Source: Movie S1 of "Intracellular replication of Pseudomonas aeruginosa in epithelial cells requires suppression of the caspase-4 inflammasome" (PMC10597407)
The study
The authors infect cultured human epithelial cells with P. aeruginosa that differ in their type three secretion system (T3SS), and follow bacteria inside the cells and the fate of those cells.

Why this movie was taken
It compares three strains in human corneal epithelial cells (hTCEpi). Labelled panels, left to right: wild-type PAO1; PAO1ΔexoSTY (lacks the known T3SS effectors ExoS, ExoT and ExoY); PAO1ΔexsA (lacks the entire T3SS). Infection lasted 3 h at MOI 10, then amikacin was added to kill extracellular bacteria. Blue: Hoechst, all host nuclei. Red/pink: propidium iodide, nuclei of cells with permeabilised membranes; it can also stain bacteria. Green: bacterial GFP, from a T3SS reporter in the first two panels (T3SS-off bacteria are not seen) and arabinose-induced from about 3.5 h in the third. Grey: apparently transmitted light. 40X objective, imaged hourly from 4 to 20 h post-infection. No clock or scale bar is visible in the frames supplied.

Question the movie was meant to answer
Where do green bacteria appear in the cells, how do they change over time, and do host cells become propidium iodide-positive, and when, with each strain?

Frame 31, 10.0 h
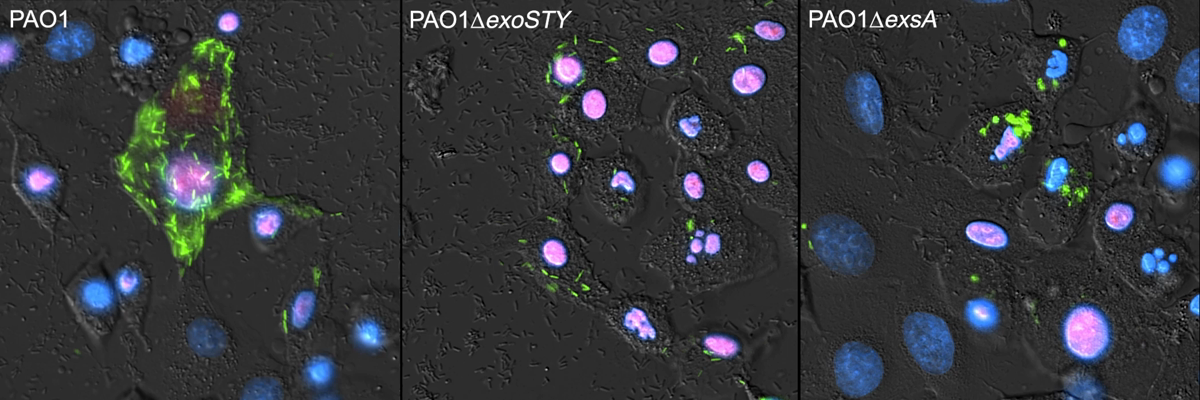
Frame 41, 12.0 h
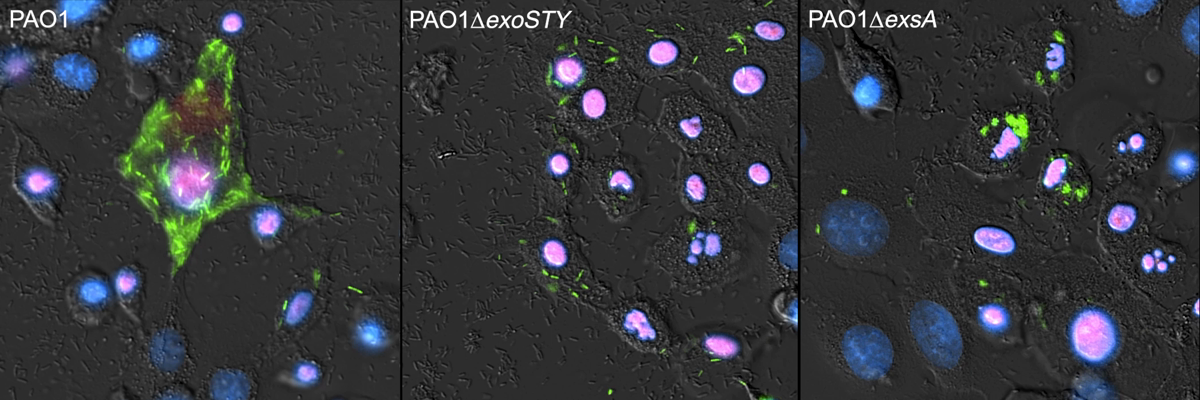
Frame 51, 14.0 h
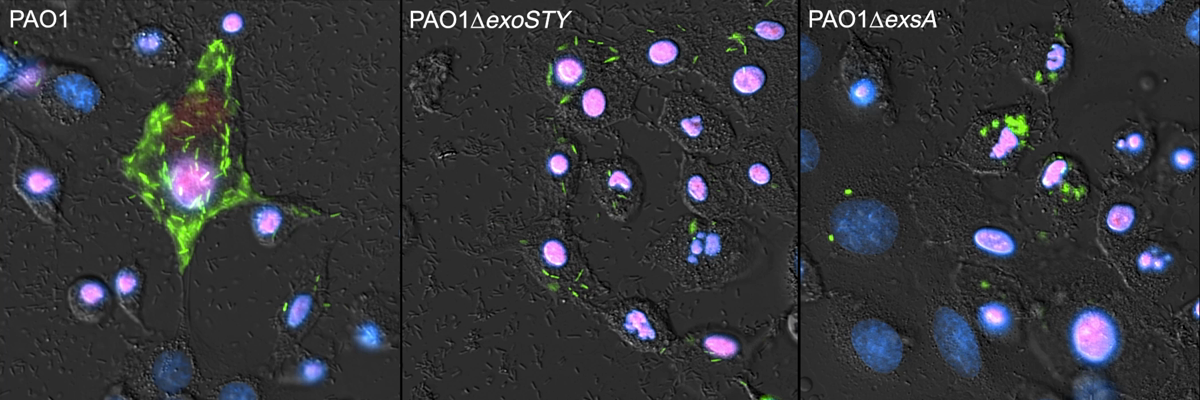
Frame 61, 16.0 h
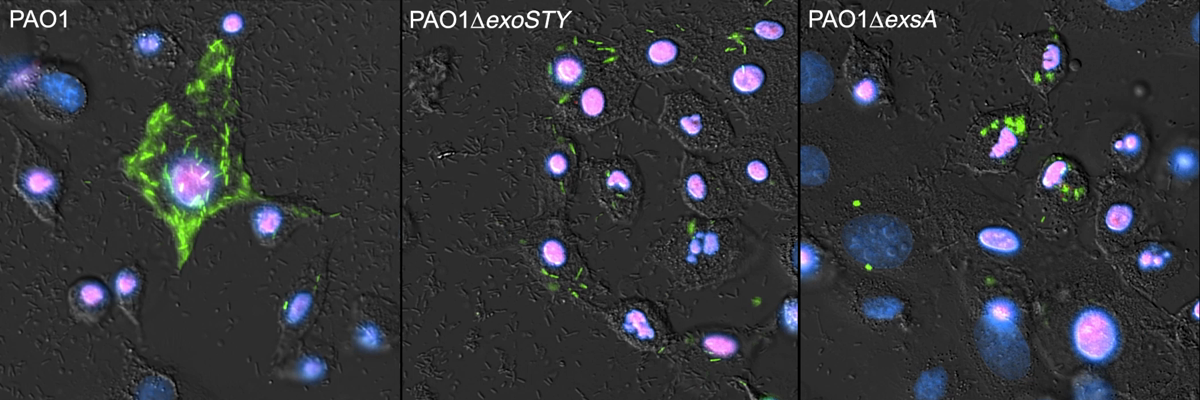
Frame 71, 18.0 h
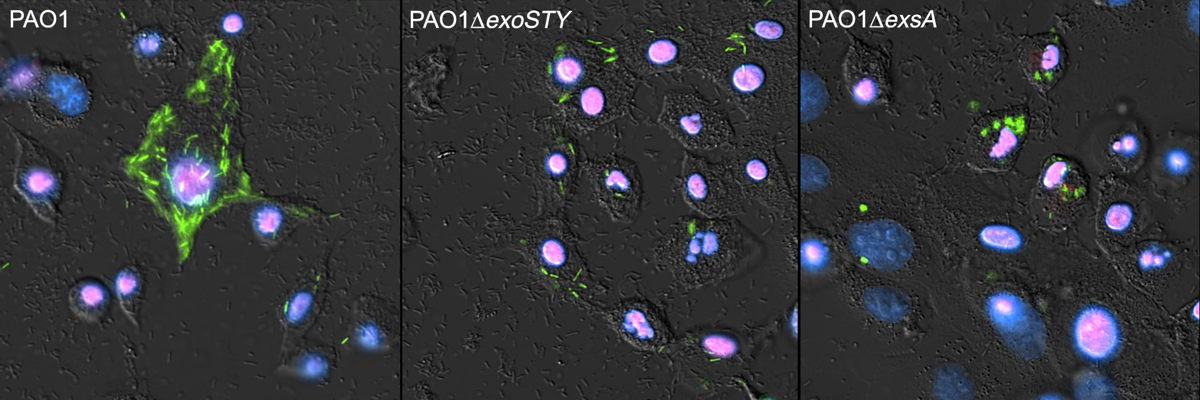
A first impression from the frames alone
A nucleus loses PI but keeps Hoechst, while a GFP-positive body stays beside it. Seen: the three balls are PI-positive at 10-11 h, fade by 12-13 h, and are mainly Hoechst-positive from about 14 to 20 h. A GFP-positive body beside one ball becomes clearer from about 12 h and persists. Most other lysed nuclei in this panel stay strongly PI-positive. The earlier explanation, DNA degradation, should also remove Hoechst, which is not obvious here. Inference: the cause could be loss of PI-stained RNA, a chromatin change favouring minor-groove Hoechst over PI intercalation, nuclease activity near the bacteria, or, less likely, membrane resealing. If common, this would make single-time PI counts miss dead cells.

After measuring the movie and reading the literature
Dead nucleus halves its death-dye signal
One broken-up nucleus in a dead infected cell lost about half of its red death-dye signal within three hours while its blue DNA stain fell much less, a stronger case of a modest fading seen in most measured dead corneal nuclei in these movies.

When a cell's membrane fails, propidium iodide (PI) enters and stains its nucleus. The first reader noticed one dead corneal cell in the deltaexoSTY panel whose broken-up nucleus seemed to lose PI while keeping Hoechst, beside a green bacterial body.

What cannot be tested comes first. The movie is a compressed composite with no RNase, DNase, TUNEL or second-dye control, so the cause is open. Hoechst in the larger balls is near the display ceiling, so its retention is only partly measurable.

The PI fall is real. The nucleus turns PI-positive between 9 and 10 h, peaks at 11 h, falls to about half by 14 h, and stays flat to 20 h. All four balls lose PI. Whole-nucleus Hoechst falls about 7%, and sharpness and area barely change, so focus is not the reason. But the only ball clearly below the Hoechst ceiling loses about 40% of its Hoechst by 20 h. During the main step its PI still falls further, to 0.40 against 0.83-0.88.

Three details need correcting. PI fades but does not vanish. There are four balls. The green body is faint at 9 h, full at 10 h and constant afterwards, so it appears around lysis rather than at 12 h.

It is also less exceptional than it looked. In Movie S1 the median of 20 dead nuclei ends at 78% of peak PI; 4 of 20 end at or below 65%, and only this one at or below 55%. In Movie S2 the median of 59 is 74%, with 16 at or below 65% and 5 at or below 55%. Several of those also lose some Hoechst. HeLa cells gave 3 usable, clipped nuclei, too few to call an absence. Clipping hides loss in brighter nuclei.

The tempting repeat, a fragmented nucleus in the deltaexsA panel, is a focus change. Nearby bacteria do not predict loss, while earlier death does, as expected from bleaching or slow post-mortem change. Bleaching alone does not fit the plateau here. Resealing is unlikely but untested, and the cell's outline and texture do keep shifting somewhat.

By inference, this is ordinary post-mortem chemistry: loss of RNA, altered chromatin or partial DNA degradation. Fading red cytoplasmic haze in a few Movie S2 cells fits RNA loss, but this cell has no such haze.

I found no description in the paper; Fig 2D shows this field only to 7 h. The group's assay scores PI with Hoechst by an empirical cut-off. This nucleus remains visibly PI-positive, and no missed death was shown. The result is a small caution resting on one strong example.

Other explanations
1. DNA degradation within the class above: not excluded. For: top ball loses both dyes. Against: during the step PI falls much further than Hoechst even there (0.40 against 0.83-0.88).
2. Focus drift: against, sharpness 0.95 and area 0.90. It does explain the exsA look-alike, median ratio 0.48 but integrated 37.1k -> 32.3k with visible blur at 14 h. About 3%.
3. Photobleaching: against, the fall stops at 14 h though imaging continues. For a contribution to general fading: nuclei that peaked earlier lost more (rho 0.59, p=0.003 in Movie S1; rho 0.31, p=0.003 in Movie S2; median-based); this equally fits any time-since-death process. About 8% as main cause here.
4. PI redistribution as more DNA is exposed: two same-panel controls do not halve, although they lose 17% and 7% over 11-14 h. About 6%.
5. Hoechst displacing PI, or energy transfer: Hoechst was given before and during infection only and its signal does not rise. About 5%.
6. Membrane resealing: untested without a second dye. Against, PI stays at a plateau. The shifting outline and cytoplasmic texture correlation of about 0.75-0.88, lower than 0.95-0.99 in one dead control, are not what a fully frozen ghost gives and count mildly for residual movement or a moving overlying neighbour. About 7%.
7. Action of nearby bacteria: no association, median 0.77 (n=10) vs 0.83 (n=13), p=0.44, and 0.69 (n=38) vs 0.66 (n=38), p=0.40. About 5%.
8. Display rescaling or other: remainder.

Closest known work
Nearest opened: PMC8853526, same group, dyes and corneal assay; nuclei are counted as Hoechst nuclei containing PI, with an empirical Hoechst-to-PI cut-off. Same: the assay that fading could affect. Differs: the passages read do not mention PI fading. Left as new: only a measured post-peak PI fall with smaller Hoechst change, strong in one nucleus.
PMC10597407 (opened): source paper; no report found.
PMC4802709 (opened in passages): PI imaging of dying plant cells; returned passages do not show PI loss with retained DNA dye.
PMC5007472, PMC12501301, PMC9063441 (search listings only): real-time PI in dying bacteria; reversible gasdermin-D pores; a corrigendum whose title paper says PI also binds core histones.
That PI binds RNA as well as DNA, and that dead nuclei lose dye as nucleic acid degrades, is established background, not taken from a paper opened here.

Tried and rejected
Fragmentation as shared cause: the exsA fragmented nucleus is a focus change, so 1 of 2 fragmented nuclei shows the step. Bacterial proximity: no association. Median-based ratios overcount through blur, mask jitter and small nuclei, so integrated, filtered values were used; the filter itself selects Hoechst-stable nuclei and so cannot prove Hoechst retention in general. Median-based decliners such as (555,163) look like mask jitter; (568,70) stays at 0.64 when integrated and is a real milder case. One script failed on syntax. Literature searches on PI loss, dye competition, nuclear lysis, pyroptosis, membrane repair, RNA binding and the assay gave no direct match.

